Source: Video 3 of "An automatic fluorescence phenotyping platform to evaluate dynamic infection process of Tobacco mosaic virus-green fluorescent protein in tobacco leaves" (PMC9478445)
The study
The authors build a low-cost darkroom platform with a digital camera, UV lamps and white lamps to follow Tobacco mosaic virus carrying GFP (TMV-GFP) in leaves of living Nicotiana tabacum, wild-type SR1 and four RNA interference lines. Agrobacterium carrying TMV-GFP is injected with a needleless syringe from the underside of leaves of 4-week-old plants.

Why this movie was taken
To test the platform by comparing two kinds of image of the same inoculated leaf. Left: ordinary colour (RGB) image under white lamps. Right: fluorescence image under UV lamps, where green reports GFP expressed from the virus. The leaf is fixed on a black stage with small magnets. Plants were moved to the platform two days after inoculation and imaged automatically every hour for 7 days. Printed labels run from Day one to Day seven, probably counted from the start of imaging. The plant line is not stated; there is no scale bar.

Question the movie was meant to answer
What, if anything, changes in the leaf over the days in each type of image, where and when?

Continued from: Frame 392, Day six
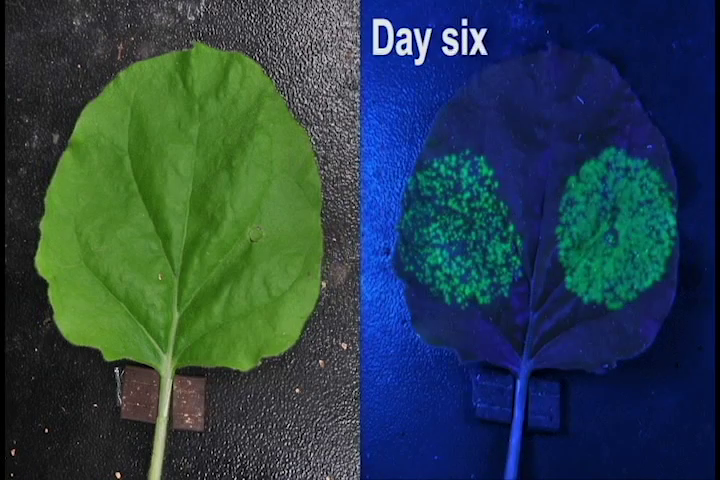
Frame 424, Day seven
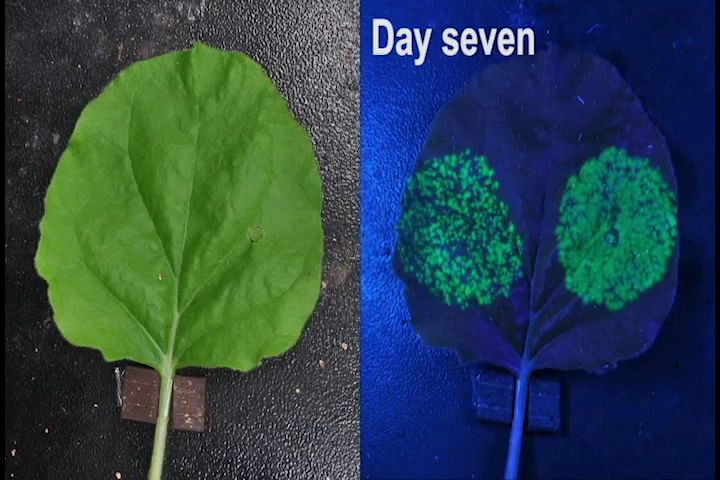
The virus makes another local gain into Day seven. GFP discs in the ringed half merge further into a nearly continuous sheet, and foci in the opposite half brighten by about a sixth and broaden in place, so more neighbours touch. The gain builds gradually while the stage lighting stays similar, continuing the rise of Day six. Continued short-range movement through plasmodesmata, plus accumulating stable GFP, probably explains it, and any RNA silencing has not cleared the infection.

The ringed field's border is scalloped, as expected if each outermost focus expands as its own disc into uninfected mesophyll. Since Day four this border has crept a few percent farther from the syringe ring than leaf expansion alone would carry it, roughly the radius of a disc. Slow outward spread is therefore likely, although brighter GFP also makes an edge look wider.

The core of the syringe imprint is now as bright as the field around it, so only the band under its rim stays dim; the opposite patch remains GFP-poor. The midrib and petiole show no GFP. The mesophyll remains turgid and evenly pigmented, so white light still does not reveal the infection.

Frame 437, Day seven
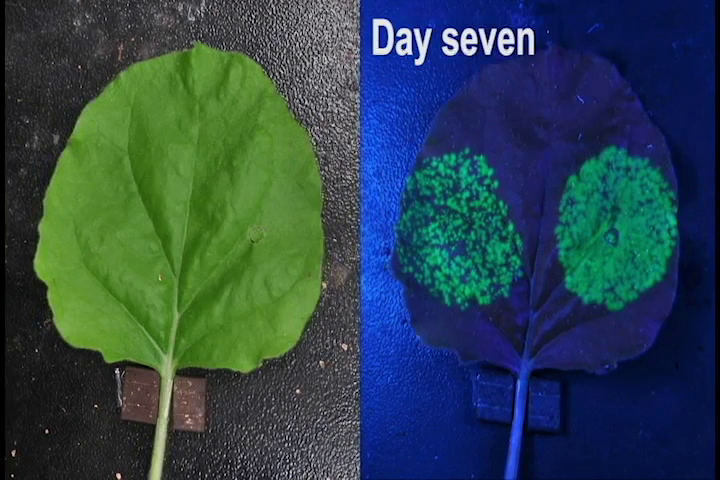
The infection holds nearly steady in this part of Day seven. GFP discs keep their positions and spacing in both halves, the signal rises by no more than a few percent once lighting is allowed for, and neither field visibly advances. The slight late reddening under UV is abrupt and extends across GFP-free blade as well, so it does not report virus; similar abrupt shifts earlier point to image colour handling rather than chlorophyll.

The dark gaps that still separate many foci in the opposite half are informative. These foci have been visible since Day two or three, yet each has widened only into a small disc, so local spread has been slow or restricted. RNA silencing, the less permeable plasmodesmata of mature mesophyll, or the burden of carrying the GFP gene, which is known to slow some viral vectors, could each contribute. The ringed half looks more complete partly because its foci became visible earlier and were already wider by Day four; whether it also began with more foci is uncertain, because crowded foci cannot be counted reliably.

The midrib and petiole remain without visible GFP, and the infected mesophyll stays turgid and evenly pigmented.

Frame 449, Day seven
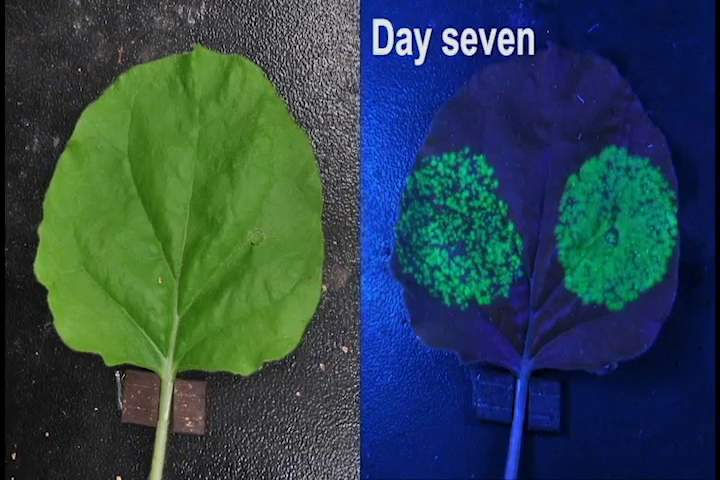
The infection changes little over these hours of Day seven. GFP foci in both halves keep their positions and spacing, and their brightness rises by a few percent at most. Both the opposite half's GFP-poor patch and the dim band at the syringe imprint persist, and neither the midrib nor the petiole gains visible GFP. Given the rise up to now, this is better read as a slow continuation than as a sign that the virus has stopped.

Side veins have confined these fields only loosely. The ringed field straddles the side vein running past the syringe ring and ends near the basal one. The opposite field straddles its lower side vein, and along the next vein toward the midrib its outermost discs now form a narrow fringe on the far side. A few foci lay there from early on, so leaked suspension probably seeded the fringe, which then grew with its discs; some passage of virus across the vein is also possible.

The mesophyll remains turgid and evenly pigmented, with no yellowing or necrosis over the infected zones. The slight downward shift under white light includes the stage, so it is camera movement, not wilting.

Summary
Agrobacterium delivers TMV-GFP DNA to mesophyll cells. From other work, their nuclei transcribe it into viral RNA, which replicates in the cytoplasm and, with movement protein, passes through plasmodesmata. GFP marks cells expressing the virus.

Through most of Day one (imaging began about two days after inoculation), no GFP was detectable. Faint separate foci appeared around the ringed site between late Day one and Day two, then around a fainter mark on the opposite half later on Day two. This fits many independent infections seeded by the injected suspension. Both fields were clear by Day three and then brightened almost continuously to the end, fastest from Day three to Day six, with no real plateau. Pinpoints became small discs, by Day four in the ringed half and later in the opposite half, probably through cell-to-cell spread plus GFP accumulation. Discs in the ringed half formed a nearly continuous sheet by Day seven; those in the opposite half stayed more separate. No GFP trail appeared in the midrib or petiole. The mesophyll stayed pigmented and turgid throughout.

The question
Fluorescence reveals the infection; ordinary colour does not. Under UV, two GFP fields develop in the inoculated zones: absent in the Day one frame, faint on Day two, distinct on Day four, and brighter and fuller on Days six and seven. Under white light, the same zones show no yellowing, mosaic or necrosis; the blade only widens by about 13%, mostly by Day four. The movie answers clearly for this leaf at whole-leaf scale. It answers only partly on mechanism: exact onset depends on lighting and camera sensitivity, individual cells are unresolved, and spread to other leaves is out of view. One leaf without a mock-inoculated control cannot show how general this is.

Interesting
GFP foci remain discrete for days, especially in the opposite half. In the study's comparison movie, foci in a wild-type SR1 leaf merge almost completely by Day seven, so such separation is not inevitable. Slow or restricted movement, RNA silencing, or patchy delivery could explain it here. I am confident of the pattern, not the cause. Compare a movement-deficient TMV-GFP and a silencing-impaired plant line, measuring focus diameter by microscopy.

The syringe imprint starts GFP-poor, but its core fills in and by Day seven matches the field around it, leaving a dim band under the rim. A GFP-poor patch in the opposite field does not fill in. Rim pressure may have injured cells, or a crease may shade them. I am confident of the filling-in and unsure of the cause. Combine viability staining with viral RNA detection, varying injection pressure.

The infected half keeps growing: the ring moves about 12% farther from the midrib, some 9% of it by Day four, and the blade lengthens by about 5%. Lengthening is hard to explain by uncurling sideways, so true expansion is likely, although width gains more than length and flattening may add to it. Early infection did not visibly halt growth. I am moderately sure. Track ink dots on infected and mock-inoculated halves to test for a subtler growth cost.

